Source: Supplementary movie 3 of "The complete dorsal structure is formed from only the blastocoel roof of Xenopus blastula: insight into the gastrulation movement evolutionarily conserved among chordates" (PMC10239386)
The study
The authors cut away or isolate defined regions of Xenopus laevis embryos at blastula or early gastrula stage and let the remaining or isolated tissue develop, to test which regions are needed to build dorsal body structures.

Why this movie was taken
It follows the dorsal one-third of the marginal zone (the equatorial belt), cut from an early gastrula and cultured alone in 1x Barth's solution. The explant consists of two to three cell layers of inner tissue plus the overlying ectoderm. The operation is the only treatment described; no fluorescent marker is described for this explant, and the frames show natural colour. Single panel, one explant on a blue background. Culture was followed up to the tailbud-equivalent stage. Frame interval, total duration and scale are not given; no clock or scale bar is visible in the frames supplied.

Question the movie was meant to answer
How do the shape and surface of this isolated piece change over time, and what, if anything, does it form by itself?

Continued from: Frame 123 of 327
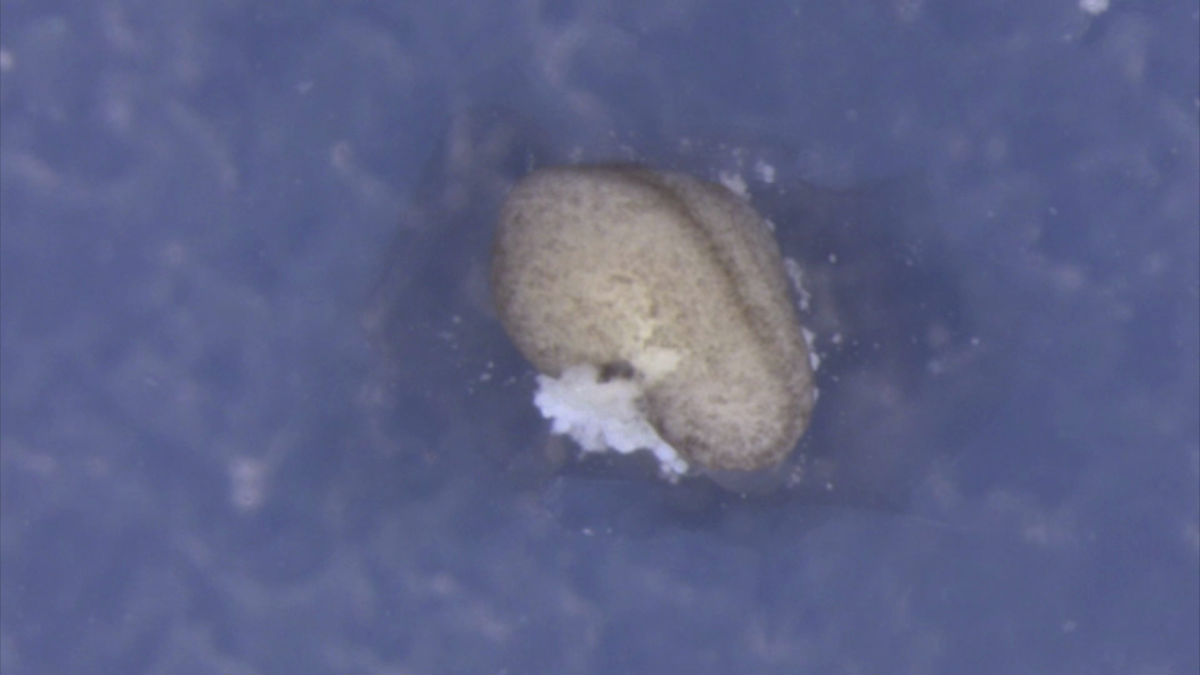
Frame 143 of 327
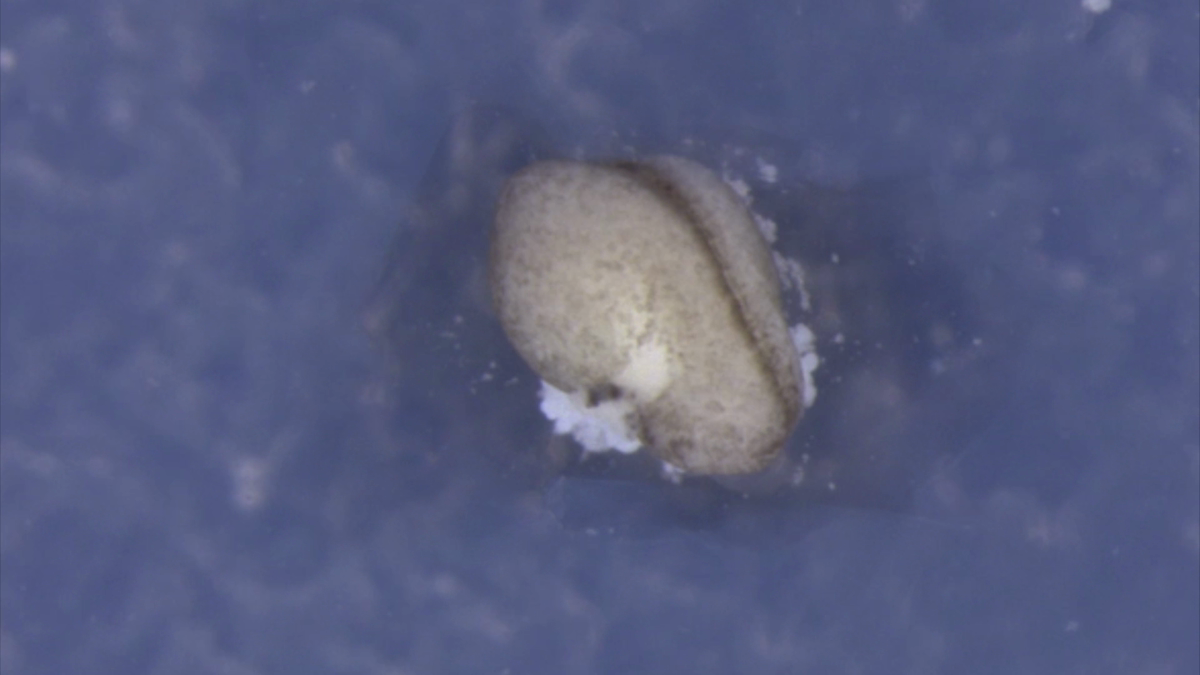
The ectoderm is deepening its furrow into a continuous groove, which supports active bending of the sheet over a passing wrinkle. The dark line sharpens steadily and extends toward the lobe's tip, while its middle stays nearly in place. Tissue beyond it narrows and rounds into a ridge, with a notch where the groove meets the contour at the darker end. Apical constriction by neural plate cells could concentrate the pigment and hinge the sheet this way, but a neural groove cannot yet be told from the inner edge of a single fold, because no matching ridge is distinct on the near side.

The ridge's outer contour draws inward and the body gains no clear length, so folding or mediolateral narrowing dominates this interval; hidden convergent extension remains possible.

On the opposite side, the outer yolk mound shrinks in view. The lobe slides over the middle of its tail, so the tail's end is left showing as a separate fragment at the lobe's contour; it is overridden rather than shed. The pale patch beside the pigment spot widens, so deep tissue is still exposed, perhaps bulging outward, and the wound is not closed there.

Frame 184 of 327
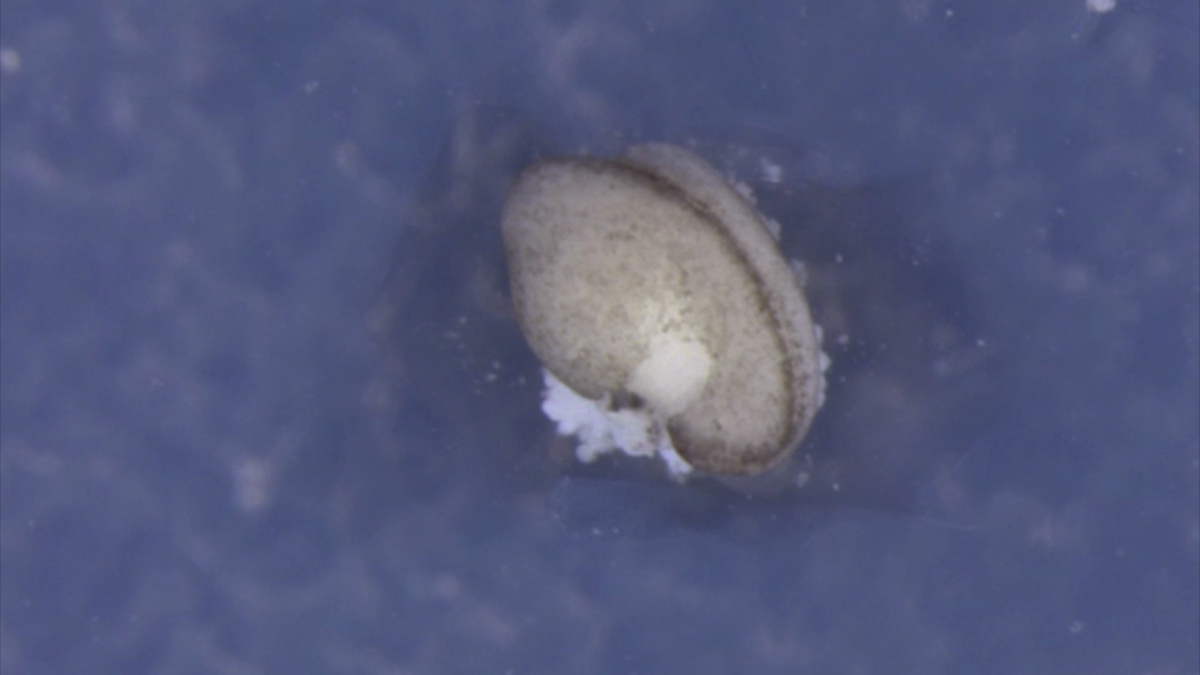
The furrowed side of the explant is arching outward, and the groove grows into a continuous curved rim that reaches the lobe's tip. The pigmented line starts nearly straight and bows steadily, then continues as a dark border around the lobe's end. The tissue beyond it evens out into a slender ridge and stands slightly proud at the darker end. This persistence and extension favour an organised fold, probably neural, though a paired fold is still not distinct. The line also becomes more speckled, which could be apically concentrated melanin in individual cells.

The furrowed side lengthens as a curve while end-to-end length hardly changes. Convergent extension there, with the wound side holding back, could bend the body this way; slight rolling could contribute.

On the concave side, the pale patch roughly doubles in width into a smooth, rounded bulge as the lobe swings away from the yolk mound. Deep yolky tissue is therefore being exposed or pushed out, and its coherent surface argues against simple cell shedding. The wound remains open.

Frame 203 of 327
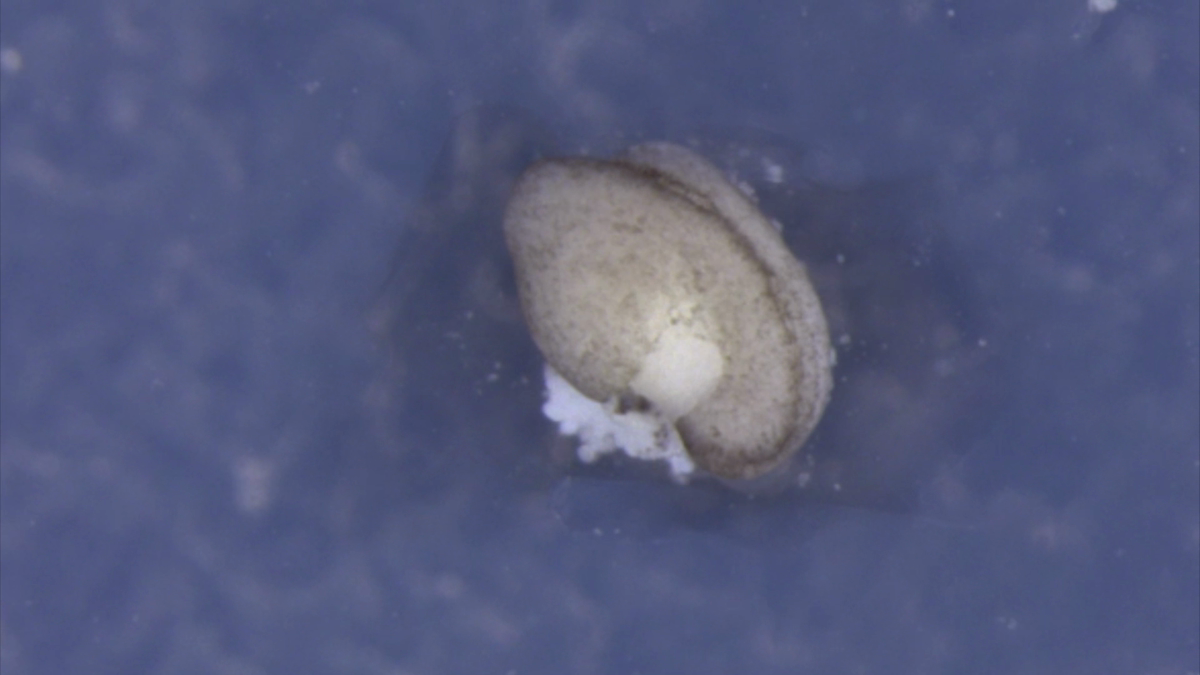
The explant is changing only slightly now, mainly by reworking its groove rather than making a new outgrowth. Along the stretch nearer the darker end, the single broad dark band gradually resolves into two close lines with a pale seam between them, while farther along and around the lobe's tip the pigment softens. The ridge beyond it fills out a little toward the lobe. Two tissue edges coming together over a sinking groove would look like this, as neural folds do during closure in intact embryos, with darkly pigmented apices passing inside. A relaxing crease or a slight roll could also give it, so a closing neural tube remains probable but unproven.

The furrowed flank bows outward slightly and the opposite flank near the darker end draws inward, so part of the change is sideways displacement or rolling. End-to-end length barely increases, giving no new evidence of convergent extension.

The pale bulge shifts with the body and widens modestly, keeping a smooth surface. Deep tissue there remains cohesive but uncovered, and the outer yolk remnant is essentially static.

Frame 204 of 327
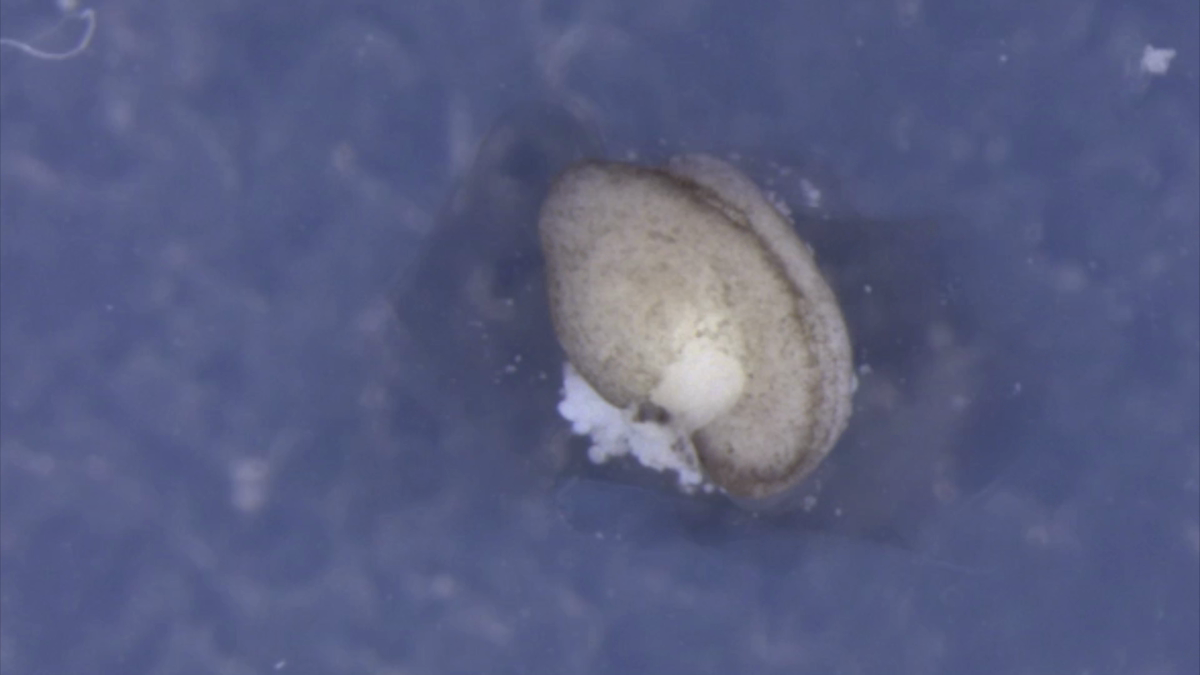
The explant shows no clear developmental change across this single frame step. Its body and yolk remnant jump together while marks in the background barely move, and a new fibre appears in the field. The dish or medium was therefore probably disturbed, or recording was interrupted, so this displacement should not be read as tissue migration.

The darker end shifts farther than the lobe because the body turns by about 5 degrees in the plane of view. A shift with that turn accounts for almost the whole change, with the body's size altered by less than 1%, so there is no sign of compaction or tilt, and any unrecorded gap held little visible development.

The ectoderm's groove keeps its two dark lines and pale seam, as well as its pigmented continuation around the lobe. Since the body turned without tilting, this is not a view from a new angle and neither strengthens nor weakens the reading of a closing neural fold. The exposed deep tissue keeps its size and smooth surface, so the wound remains open, and no new outgrowth appears.

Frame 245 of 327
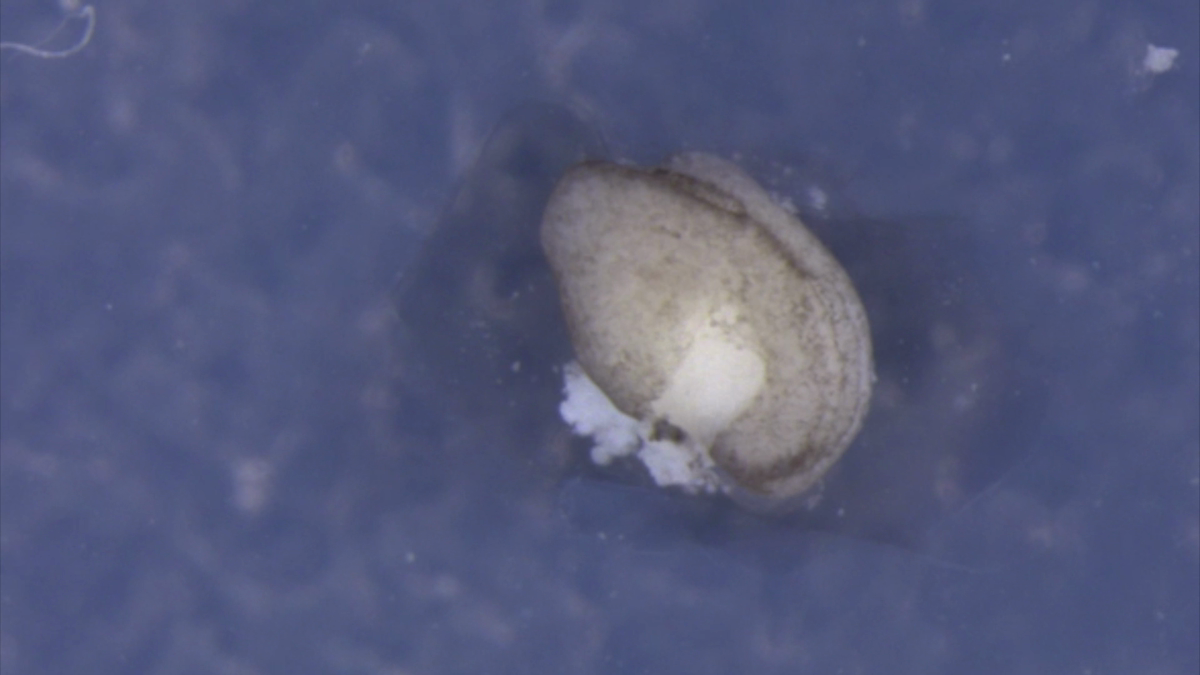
The ectoderm is remodelling its groove differently along its length. Near the darker end it stays a narrow, double-lined fold, while toward the lobe the single dark line gradually breaks up into several faint, speckled, roughly parallel rows. Around the lobe's tip the pigment also broadens and comes to lie inside the contour, with paler tissue beyond it. Neural fold fusion, with the most pigmented apices passing inside, could leave such a surface, but a relaxing or unfolding crease, or a slight roll, would do so too. Closure is therefore still unproven.

The furrowed flank bows steadily outward and the opposite flank near the darker end draws in a little, so the body becomes more bent and tapered without clear end-to-end lengthening. Convergent extension along the furrowed side could contribute, but no tail-like outgrowth has appeared.

The exposed deep tissue widens again into a larger, smooth-surfaced patch, so it is probably still being pushed out or uncovered. The outer yolk remnant loosens into two clumps, consistent with weakening adhesion.

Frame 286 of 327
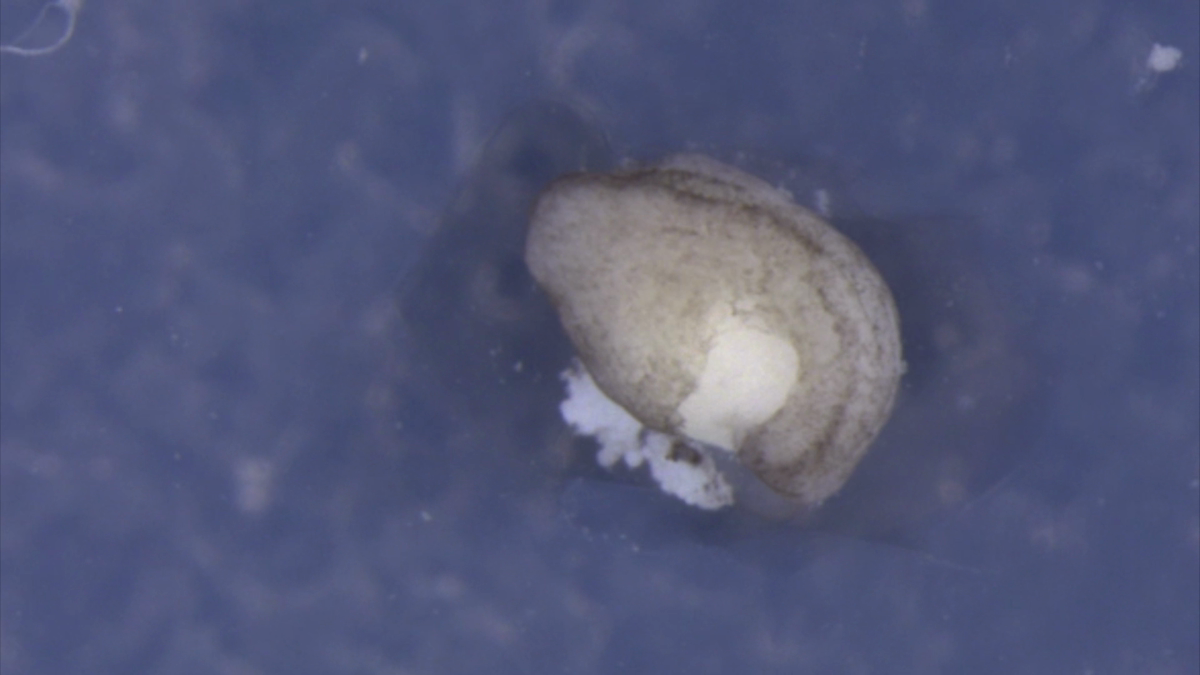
The body is now enlarging and stretching, with a narrower, rounded bulge at its darker end. That end pushes outward while the furrowed flank and lobe move gradually the other way, so simple displacement cannot explain the change. A shallow waist forms on the flank behind the bulge, and the lobe's tip becomes more angular. The body gains about 5 to 8% in length but also about 4% in width, and covers about 11% more area. Convergent extension of notochord and neural tissue may contribute, but the whole piece does not narrow, so unbending, fluid swelling, flattening or slight rolling must account for part of the gain. The lobe that led the margin over the yolk would be posterior if that margin was the blastopore lip, but no surface marker yet identifies head or tail.

The groove's double line softens and the notch beside it becomes shallower, while speckled rows persist toward the lobe. Fold closure and flattening both fit.

The cohesive deep tissue enlarges and moves with the body, remaining uncovered, while a gap opens beside the yolk remnant. The pigment spot stays with that remnant, so it is probably shed or trapped pigmented cells rather than the apical contraction suggested earlier.

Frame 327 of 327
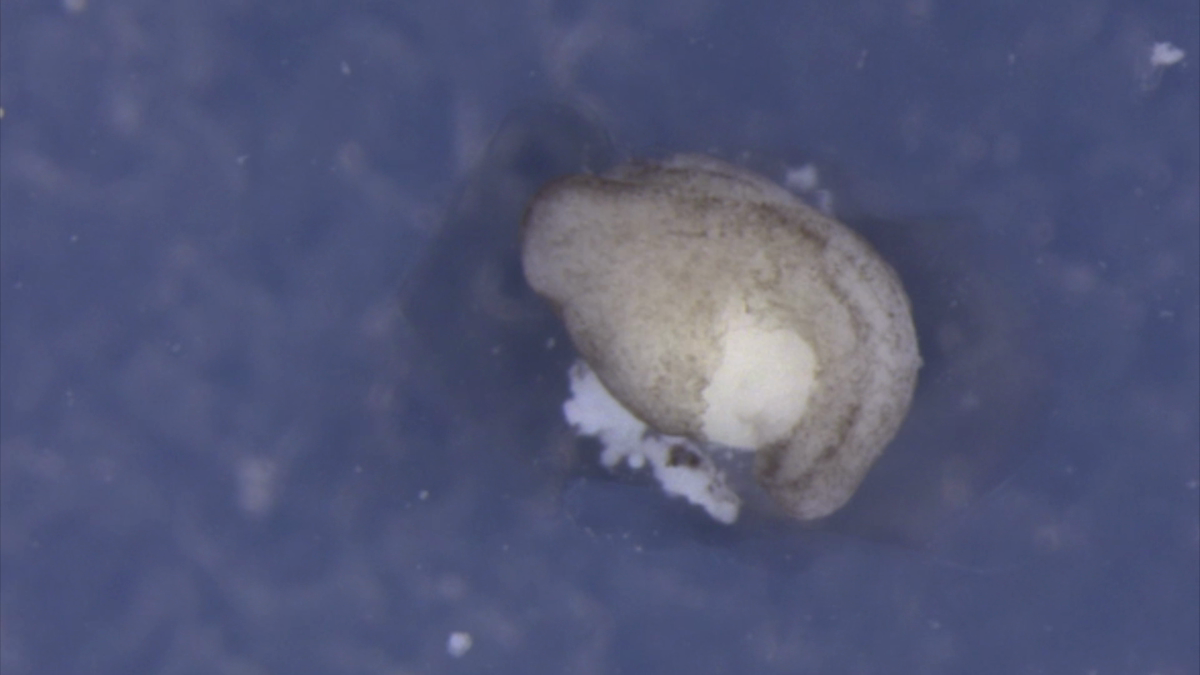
The explant continues its slow bending and stretching, while its open wound becomes rounder. The darker end narrows into a more distinct bulge as the waist behind it deepens, while the furrowed flank and lobe move gradually the other way. The modest lengthening supports convergent extension of axial mesoderm and neural tissue, though unbending, swelling or a slight roll could contribute.

The pigmented epithelium on the darker-end side now hides the tapered corner of the exposed deep tissue. Edge tension or spreading may be resuming closure there, but the patch also shifts with the body and stays broadly uncovered, so tilting could account for part of this.

The ectoderm's folds persist: a pale ridge between pigmented rows becomes clearer toward the lobe. This favours lasting, probably neural, morphogenesis over a passing wrinkle, without proving tube closure. By the last frame, the isolated piece has formed a bent, furrowed body with one bulging end, but no recognisable eye or tail; its internal tissues cannot be identified from the surface.

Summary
This explant combines organizer-derived deep mesoderm with overlying ectoderm. In intact embryos, organizer signals induce neural fate, convergent extension lengthens the axis, and neural folds rise and close. Here, the piece first rounds and compacts: its longest dimension falls by about a quarter between frames 1 and 83. From about frame 35 to 102 its pigmented sheet advances over the yolky cells. Pigment marks reach the edge and disappear, one by about frame 68, so surface probably turns under it, as at a dorsal blastopore lip. Convergence, edge tension and epithelial spreading could contribute, as could local rolling. Some yolky cells stay outside and loosen.

From about frame 102 to 123, the ectoderm forms a longitudinal furrow, which deepens by frame 143 and curves around the lobe by frame 184. It resolves partly into paired lines by frame 203 and parallel rows by frame 245, as expected of neural folding, though closure is not seen. Meanwhile a smooth patch of deep tissue widens on the concave side. The jump at frame 204 is a disturbance that turns the body by about 5 degrees in the plane of view. From frame 245 to 327 the body gains about 10% in length and one end becomes a distinct bulge; it also widens, mostly before frame 286. Frame intervals are unknown, so rates cannot be given.

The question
The movie answers this partly. It shows the shape sequence clearly: a ragged dome (frame 1), a compact bean with its pigmented sheet drawn over much of the yolky tissue (frames 61 to 102), a furrowed, arched body (frames 123 to 203), and a longer, bent body with a waist and end bulge (frames 286 to 327). The isolated piece can therefore fold its surface and become asymmetric without the rest of the embryo. Involution-like turning, neural folding and some axial extension are the likeliest explanations. An operated embryo in a companion movie of the study shows the same order, a lip advancing over yolk and then a dark line along the advanced lobe, and goes on to form a longer body with a compact dark spot at one end that is probably a cement gland. No such spot is evident here. The surface view cannot identify notochord, somites or a neural tube, establish head and tail, or show a completed dorsal axis. It also includes no control explant from another region.

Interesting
First, deep tissue reappears as a smooth patch that grows from frame 123 to about 286 and then stops enlarging, after earlier narrowing. Extending axial tissue may push yolky endoderm outward, or the ectoderm may be too scarce to cover it. The growth is clear, though rolling may contribute; its cause is uncertain. Lineage labelling, or grafting extra ectoderm, would test this.

Second, the furrow lies along the convex flank, opposite the open patch. Extension on one side, restrained on the other, could bend the body. I am moderately confident of the arrangement, less so of the mechanism. Tracking labelled cells and blocking planar cell polarity signalling would test it, with sections and Sox2 staining to identify neural tissue.

Third, the outer yolk crumbles into rounded cells while the patch stays cohesive. The difference is clear and could reflect cut damage or cell types with different adhesion. Viability dyes, C-cadherin staining and endoderm markers could distinguish these.

